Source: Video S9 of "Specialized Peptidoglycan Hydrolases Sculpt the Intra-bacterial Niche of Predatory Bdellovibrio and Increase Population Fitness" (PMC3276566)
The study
The authors delete two Bdellovibrio bacteriovorus genes, bd0816 and bd3459, which encode proteins related to PBP4 peptidoglycan-cutting enzymes, singly and together, and compare how wild-type and mutant predators attack Gram-negative prey. Bdellovibrio enters the periplasm of its prey and grows there.

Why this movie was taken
It is one of a set of examples of encounters in which two predators are attached to the same prey cell. This one shows the wild type, strain HD100, with Escherichia coli K-12 MG1655 as prey. An encounter was counted only if both predators stayed attached for at least 10 min. Predators and prey were mixed, left 10 min at room temperature, then placed on a 1% agarose-Ca/HEPES pad and filmed by phase contrast with a 100x objective. There is no fluorescent marker; cells look dark on a grey background. Single panel. Images were taken every 1 min and play at 7 frames per second; some frames of the file are repeats, and no clock is printed. Scale bar 2 µm.

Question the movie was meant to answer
When two wild-type Bdellovibrio are attached to one prey cell, what does each of them do, and when?

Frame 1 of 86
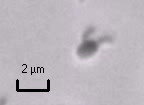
Two *Bdellovibrio* are fixed to one *E. coli* by one pole each, and both are still outside it. The curved, roughly 1 µm bodies project from separate sites, one on the prey's flank and one near its end.

From other work, a predator attaches by the pole opposite its flagellum, opens a small pore in the prey's outer membrane and peptidoglycan, and squeezes into the periplasm. Type IV pili on that pole are needed for predation, but their retraction is not needed for entry (PMC4237445), so what moves the predator inward is unknown. It then seals the pore (PMC10482364) and digests the prey cytoplasm from between the membranes. During invasion the rod-shaped prey usually rounds into a bdelloplast, because cutting peptide cross-links lets the wall relax; later work assigns this cutting to Bd0816 and Bd3459 (PMC4686830), and this wild type has both. The experiment asks whether and when each predator enters, and whether the first to act affects the other's chance.

The prey is already a stubby oval, about 1.3 by 0.9 µm, short for *E. coli*. Its wall may have begun to be remodelled during the attachment time before filming, though a naturally short or tilted cell would look similar. With no earlier frame, rounding can't be confirmed, nor can it be said which predator attached first.

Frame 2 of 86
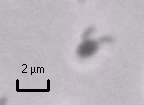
Both predators stay attached and outside the prey over this interval of about a minute at most. Each keeps its site, one on the flank and one near the end, and about the same length still projects from the prey, so neither has measurably begun to enter. The cells held their angles to the prey, with no swinging or pivoting beyond a slight shift. That fits a firm hold by the attached pole, though the agarose also restrains them.

If either predator is working on the wall now, it is probably local pore-making at the attached pole, which phase contrast can't resolve. The prey keeps its stubby oval outline. Its slightly more even darkness comes with a changed halo, so it is better read as a focus shift than as rounding or loss of cytoplasm.

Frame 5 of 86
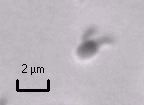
Neither predator has begun to enter. Both *Bdellovibrio* still project from the prey at the same sites, angles and lengths, so two wild-type cells are sharing one prey with no visible displacement of either. Several images here look like repeats, so probably only a minute or so of real time has passed, which is too little to call this a stall.

The prey keeps its stubby oval outline, with no further rounding. Its side facing the predators now looks darker than its far side, and the predator near its end joins it without the faint gap seen before. Cytoplasm condensing near the attachment sites, or one predator's pole pressing in, could look like this. However, the change arrives in one step as the bright halo tightens around the whole prey, so refocusing is the better explanation. Pore-making may be under way beneath the attached poles, but nothing here shows it.

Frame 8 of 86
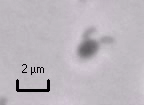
Both *Bdellovibrio* remain outside the prey, and neither has visibly advanced into it over what is probably a single one-minute step. Their free ends lie where they did before, and the flank predator still curves out from the same site at about the same length, so no measurable part of either body has passed through the wall.

The predator near the prey's end is again separated from it by a pale gap, but its free end has not retreated. This is probably the thin attached pole lost in the changed focus rather than detachment. The prey's darker side has also evened out as its halo spread, which supports the earlier view that this asymmetry was optical, not condensed cytoplasm or an invading pole.

The prey remains a short oval with no convincing further rounding. The predators may be preparing their entry pores, but any wall cutting so far has produced no resolvable change.

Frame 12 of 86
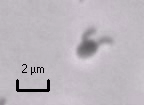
Both *Bdellovibrio* are still attached and outside the prey, and neither has measurably entered over what is probably one more real one-minute step. The flank predator keeps its site, curve and projecting length, and the free end of the other has barely moved.

The predator near the prey's end is again continuous with it, now seen as a curved cell arching down to the prey surface by its narrow attached pole. This supports the earlier reading that the gap was a loss of focus, and that this cell never let go. The prey's darker side facing the predators has also returned together with the tighter halo. Because it comes and goes with focus, it is not evidence of condensing cytoplasm or of a pole pushing inside.

The prey remains a short oval without clear further rounding. Both predators are probably still in the attachment or pore-forming stage, and neither is visibly ahead.

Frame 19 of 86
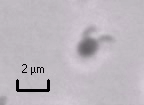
The prey is probably starting to round up while both *Bdellovibrio* are still outside it. Over what are probably two real one-minute steps, its slanted oval becomes more nearly circular, by a similar amount in each: the ratio of its axes falls from about 1.3 to 1.2. The change comes mainly from the short axis widening to about 1.06 µm, with little loss of length. This fits peptide cross-links being cut so that the wall relaxes outward, with Bd0816 and Bd3459 as the likely enzymes, and it would mean wall cutting begins before either predator visibly advances. The halo has widened again, and defocus also smooths an oval into a disc. The prey was clearly more oval under equally broad halos in the first minutes, however, so focus alone is a poor explanation. A change in the prey's tilt remains possible, and the rounding should persist when focus sharpens.

Neither predator has measurably entered. The flank cell looks thinner and fainter, but its free end is still in the same place, so this is not evidence of a body passing inside. The cell near the prey's end also keeps its projecting length. There is still no visible leader.

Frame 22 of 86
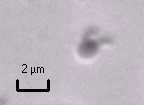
The prey's rounder shape holds as focus changes again, which strengthens the case that its wall has begun to relax. In what is probably one real one-minute step, the halo tightens, yet the *E. coli* stays close to circular, roughly 1.1 by 1.0 µm, rather than returning to its earlier slanted oval. Under a similarly tight halo a few minutes ago it was about 1.2 by 0.9 µm, so refocusing doesn't explain the change. The edges facing the predators are blurred, and a tilt of the prey could still contribute. If it holds, peptide cross-links are probably being cut while both *Bdellovibrio* are still outside, and the images can't say which predator supplies the enzymes.

Neither predator has measurably entered: both free ends remain about where they were, and the bodies look broader only because they are blurred. The dark patch on the prey's predator-facing side is back and more compact. An invading pole or condensing cytoplasm could produce it, but it again arrives with the tighter halo and no predator has shortened, so optics remain the better explanation.

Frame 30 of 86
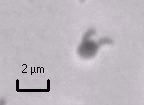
Both *Bdellovibrio* remain outside, while the prey's rounding now looks more secure. With both predators in sharper focus after probably two more one-minute steps, the *E. coli* is still nearly circular, about 1.2 µm across, and has not returned to its earlier slanted oval. This meets the test set earlier and fits a wall already relaxed by cutting of peptide cross-links, probably by Bd0816 and Bd3459. The movie doesn't show the enzymes or which predator supplies them, and a slight tilt of the prey is still possible.

Neither predator has measurably entered. Both slimmer, clearer bodies keep their curves and nearly the same free-end positions, so the slimming is focus, not passage through the wall. The cell near the prey's end still joins it by a narrow pole, while the flank cell meets it more broadly. That broad contact could be early entry, but without shortening there is still no leader. The prey's dark patch also spreads as its halo softens, again fitting optics better than an invading pole.

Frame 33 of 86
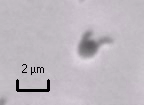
The flank *Bdellovibrio* may now be starting to enter, the first sign of a leader. In probably one real one-minute step, its free end draws about 0.2 µm toward the prey and its hooked outline straightens, while its broad base merges more smoothly with the prey's shoulder. The other predator keeps its narrow attachment and projecting length under similar focus, so a change in focus alone is a weaker explanation than before.

If real, this fits the flank cell pushing its attached pole through a pore into the periplasm of a prey whose wall already looks relaxed. The body could instead have pivoted or tilted, which would also shorten its projection, so continued shortening is needed to confirm entry. The prey's dark patch is slightly more compact, but it lies nearer the other predator's side and doesn't mark an invading pole. The prey stays roundish, with its shoulder slightly drawn toward the flank cell.

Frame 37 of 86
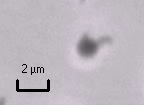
The flank *Bdellovibrio* is now very probably entering the prey, making it the first of the two to do so. In what is probably a single one-minute step, at least half of its remaining projection is lost. Its free end draws about 0.2 to 0.3 µm closer to the prey, leaving a short, tapering stub on the shoulder. This is the continued shortening needed after the earlier, smaller advance. Focus softens too, but the other predator becomes fainter without shortening much, so defocus alone is a poor explanation. Tilting is less likely but not excluded.

The flank cell is probably squeezing through its pore into the periplasm, and its rapid advance contrasts with the long wait outside. The *E. coli* stays nearly circular and is more evenly dark, which fits a relaxed wall and added predator mass, although the broader halo could also even out its darkness. The second predator stays attached outside near the prey's end, with no visible advance.

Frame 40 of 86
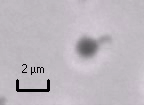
The flank *Bdellovibrio* has now probably finished entering the prey. Its remaining stub disappears into the *E. coli* outline in what is probably one real one-minute step, leaving only a faint bulge at the shoulder. Three successive losses of projection, each ending nearer the prey, fit passage through a pore into the periplasm much better than tilting. Focus is slightly softer, but the other predator is still visible, so defocus alone wouldn't erase the stub. Once it began to shorten, the cell probably went in within about two to three minutes, much faster than its wait outside.

The prey is now a smooth, nearly circular body about 1.3 µm across, as expected of a bdelloplast with a relaxed wall. The predator inside can't be distinguished from prey cytoplasm. The second predator remains attached outside with nearly its full projection; its slight fading is within the focus change. Pore resealing and further wall modification may be under way, but neither is visible, nor is it clear whether the second cell is now excluded.

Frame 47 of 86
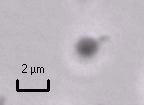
The flank *Bdellovibrio* now appears to be fully inside the prey. Over probably two real one-minute steps, the faint bulge it left on the shoulder smooths away and no stub reappears, which supports entry over tilting. The *E. coli* stays a nearly circular bdelloplast about 1.3 µm across. Its wall therefore held together after being breached, as expected if the pore is being resealed, although the seal itself can't be seen.

The second predator is still attached outside near the prey's former end. In the last step it looks thinner, fainter and straighter, and its free end lies about 0.2 µm nearer the prey, leaving roughly 0.6 µm outside. This is probably the start of its own entry, and it matches the size of the flank cell's first advance. The halo hardly changes in that step, so defocus is a weak explanation, though a tip tilting out of focus would also look short and faint. If the shortening continues, the first entry has not shut this cell out; for now that remains open.

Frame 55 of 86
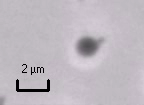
The second *Bdellovibrio* now very probably is entering the same prey, following the flank cell. Across two successive one-minute steps of about 0.1 µm each, its free end moves about 0.2 µm closer to the *E. coli*, and the projection falls from about 0.6 to 0.4 µm. The stub is darker and crisper in the last image, so loss of focus is unlikely to have trimmed it. Tilting remains possible, but a stub that keeps shortening from the same site fits passage through a pore better.

The first predator's entry has therefore probably not shut out the second, which began to shorten clearly only about two minutes after the first disappeared inside. It may already have been attached and preparing its own pore before any wall change could exclude it; that is a guess, since neither pore nor enzymes are visible. The bdelloplast stays round and about 1.3 µm across, so a second breach is not visibly collapsing it.

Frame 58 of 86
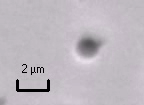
The second *Bdellovibrio* is probably still pushing into the prey. In what is likely a single one-minute step, its distinct stub becomes a short, broad cone on the bdelloplast's shoulder. The clearly dark part now projects only about 0.3 µm, down from about 0.4 µm, and merges smoothly with the prey, much as the flank cell's tapering stub did midway through entry. A faint smear still reaches almost as far as the old tip, however, so some of this loss could be blur.

The predator-facing edge has blurred even though the halo tightened, so the case for entry rests on the trend of shortening at one site rather than on this step alone. The darker predator-facing side again arrives with this optical change, so it doesn't locate either predator inside. The bdelloplast keeps its round shape and size, so its wall is still holding while the second cell probably passes through.

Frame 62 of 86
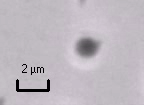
The second *Bdellovibrio* is probably most of the way into the prey, with only its rear end still outside. In what is likely a single one-minute step, its broad cone shrinks to a small point on the bdelloplast's shoulder, projecting about 0.2 µm. The faint smear that reached toward the old tip has gone. Because the predator-facing edge is now crisper, much of that smear was probably blur, so the true advance in this step is small, perhaps 0.1 µm. The remaining point sits at the same site, which fits the predator continuing through one pore rather than letting go.

The *E. coli* stays round, about 1.3 µm across, so its wall shows no sign of failing with one predator probably inside and another nearly so. Its darkness has evened out as the halo broadened, again an optical change that doesn't reveal either predator or digestion of the cytoplasm. Entry is not complete until this point disappears and stays gone.

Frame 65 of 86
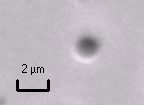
The second *Bdellovibrio* is probably all but inside the prey. In what is likely a single one-minute step, the dark point on the bdelloplast's shoulder is lost, leaving at most a faint smear at the same site. No detached predator lies nearby, which again favours passage through the wall over letting go. However, the predator-facing edge blurs in the same step, and that could hide a tip only about 0.2 µm long, so completion needs a crisper view in which no point returns.

If this holds, both wild-type cells have entered one prey, the second beginning within minutes of the first finishing. The *E. coli* remains round and about 1.3 µm across, without shrinking or losing its darkness overall, so its envelope has probably survived two breaches. Each pore may be resealed behind its predator, but no seal is visible. The darker predator-facing side has returned with the focus change and doesn't locate either cell inside.

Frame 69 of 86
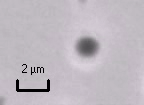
The second *Bdellovibrio* now appears to be fully inside the prey, so both wild-type predators have very probably entered the same *E. coli*. In what is probably a single one-minute step, the last faint smear at its entry site disappears and no point returns, although the predator-facing edge is now crisper. That is the check the previous note asked for, and the absence of a freed cell nearby still argues against detachment.

The second cell took roughly six minutes from its first clear shortening, against two to three for the flank cell. It may have met a prey already partly occupied or with an altered wall, but one pair can't show that, and its start is uncertain.

The bdelloplast remains smooth, nearly circular and about 1.3 to 1.4 µm across, so its envelope is holding after two breaches, probably with both pores resealed. Its darkness has evened out with the focus change, which says nothing about where the predators lie or whether digestion has begun.

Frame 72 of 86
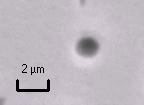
Both *Bdellovibrio* very probably remain inside the *E. coli*, and the bdelloplast did not visibly change over what is probably one real one-minute step. No point returns at either entry site. The faint grey patch beside the predator-facing side has straight, blocky edges, so it is image compression rather than a predator backing out. A very short tip hidden under it can't be excluded from this view alone.

The bdelloplast stays nearly circular, about 1.3 µm across, and dark, with no sign of bursting or gross loss of contents after two probable breaches. That fits resealed pores and a relaxed but intact wall. In other work, predator growth inside prey takes hours, so the lack of visible digestion or elongation within these few minutes is expected.

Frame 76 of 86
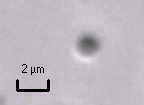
Both *Bdellovibrio* very probably remain inside the *E. coli*, with no new biological event over what is probably one real one-minute step. No stub reappears at either former entry site and no freed predator lies nearby, although the predator-facing edge is too blurred to exclude a very short tip.

The bdelloplast looks slightly paler, with its darkness drawn toward the predator-facing side. Loss of cytoplasm or predators pressed to one side could look like this, but other cells at the edge of the view fade in the same step, so a focus change is the better explanation. The prey is still round and about 1.3 µm across, so its envelope shows no sign of failing after two probable breaches.

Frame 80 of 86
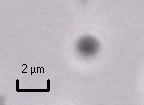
Both *Bdellovibrio* very probably remain inside the *E. coli*. In what is probably one real one-minute step, the predator-facing edge of the bdelloplast clears to a smooth arc with no point or stub at either former entry site. This removes the main remaining doubt, that blur was hiding the second cell's tip, and it makes backing out unlikely, since no freed predator lies nearby.

The bdelloplast's darkness is restored and spread more evenly, while cells at the edge of the view darken in the same step. The earlier paleness was therefore a focus effect, not leakage of cytoplasm or predators pressed to one side.

The prey is still nearly circular, about 1.3 to 1.4 µm across, several minutes after the second entry. An envelope breached twice without bursting or shrinking fits resealed pores and a relaxed but continuous wall, though neither seal is visible. Digestion may have begun, but nothing here shows it.

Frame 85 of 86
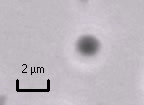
Both *Bdellovibrio* very probably remain inside the *E. coli*, with no visible biological change over what is probably one real one-minute step. The predator-facing edge stays a smooth arc with no stub at either entry site, and the bdelloplast keeps its round shape, about 1.3 to 1.4 µm across. Its centre is only marginally darker, within earlier focus changes, so this shows neither condensing cytoplasm nor digestion.

The stable outline about four minutes after the second entry supports a wall that is relaxed but still continuous, with both pores probably resealed. In this encounter, then, two wild-type predators entered one prey in sequence, flank cell first, and the first entry didn't shut out the second. In other work, rounding by Bd0816 and Bd3459 acts as an occupancy signal that keeps later predators out (PMC4686830). Here the prey was already round several minutes before the second cell clearly shortened, so a round outline alone did not exclude it. One guess is that the signal blocks new arrivals better than a predator already attached with its own pore under way. Testing that needs many pairs and the mutants, since no enzyme activity is visible here.

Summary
*Bdellovibrio* attaches by one pole, opens a pore in the prey's outer wall and pushes into the periplasm. Enzymes that cut peptidoglycan cross-links relax the wall, rounding the prey into a bdelloplast (PMC4686830).

Times are estimates from one real image per 3.5 frames or so, 25 images over about 24 minutes. Filming began at least 10 minutes after mixing, so attachment itself was missed. For about 9 minutes both predators stayed outside an *E. coli* that was already short. Its oval outline rounded gradually: the ratio of its axes fell from about 1.3 at 4 minutes to 1.2 at 6 (frame 19) and 1.1 at 9 (frame 30), and it was almost circular by 10. The flank predator shortened from about 10 minutes and disappeared into the prey by about 12 (frames 33–40). The second clearly shortened from about 14 minutes and was inside by about 20 (frames 47–69). The bdelloplast then stayed round and intact to the end. Pores, resealing, enzymes and digestion were not visible.

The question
Both wild-type predators very probably entered the same prey, one after the other. The flank predator went first (about 10–12 minutes, frames 33–40). The predator near the prey's end stayed attached outside throughout that entry, then followed through its own site (about 14–20 minutes, frames 47–69), beginning clearly about two minutes after the first had disappeared. No stub returned by frames 80–85, and no freed cell appeared nearby.

The movie answers what each did clearly for this one encounter. It answers when only partly: frames repeat, there is no clock, and focus shifts blur the start and end of each entry. It can't show how often wild-type pairs do this, or whether the deleted genes matter. In another wild-type example (Video S7), the second predator was still outside about 18 minutes after the first went in.

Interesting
1. The prey rounds before either predator visibly advances (frames 12–30), so wall relaxation probably begins from attached, external predators. I am fairly sure, because the prey was more oval earlier under matched focus, and in the single-predator Video S1 the prey also began to round before its predator shortened; tilt could still contribute. Labelling prey peptidoglycan with fluorescent D-amino acids and filming single-predator attacks by each mutant would test this.

2. The second entry took about 6 minutes against 2–3 for the first. A relaxed or partly occupied prey might be harder to push into. I have low confidence: single or first entries in Videos S1 and S7 took roughly 4–7 minutes, so the flank cell may simply have been fast. Measuring many pairs with fluorescent predators, against single entries, would show whether second entries are slower.

3. The prey's outline area grew by about 10% during rounding and first entry (about 0.98 to 1.10 µm² between frames 2 and 40, under similar halos), but did not grow further after the second predator entered (1.11 µm² at frame 80). Wall relaxation may account for the growth, with the second predator's volume made room for by loss or compression of prey contents. I have low confidence, because halo changes alter apparent size and depth is not seen. A fluorescent prey envelope imaged in z-stacks, comparing one and two invaders, would test it.

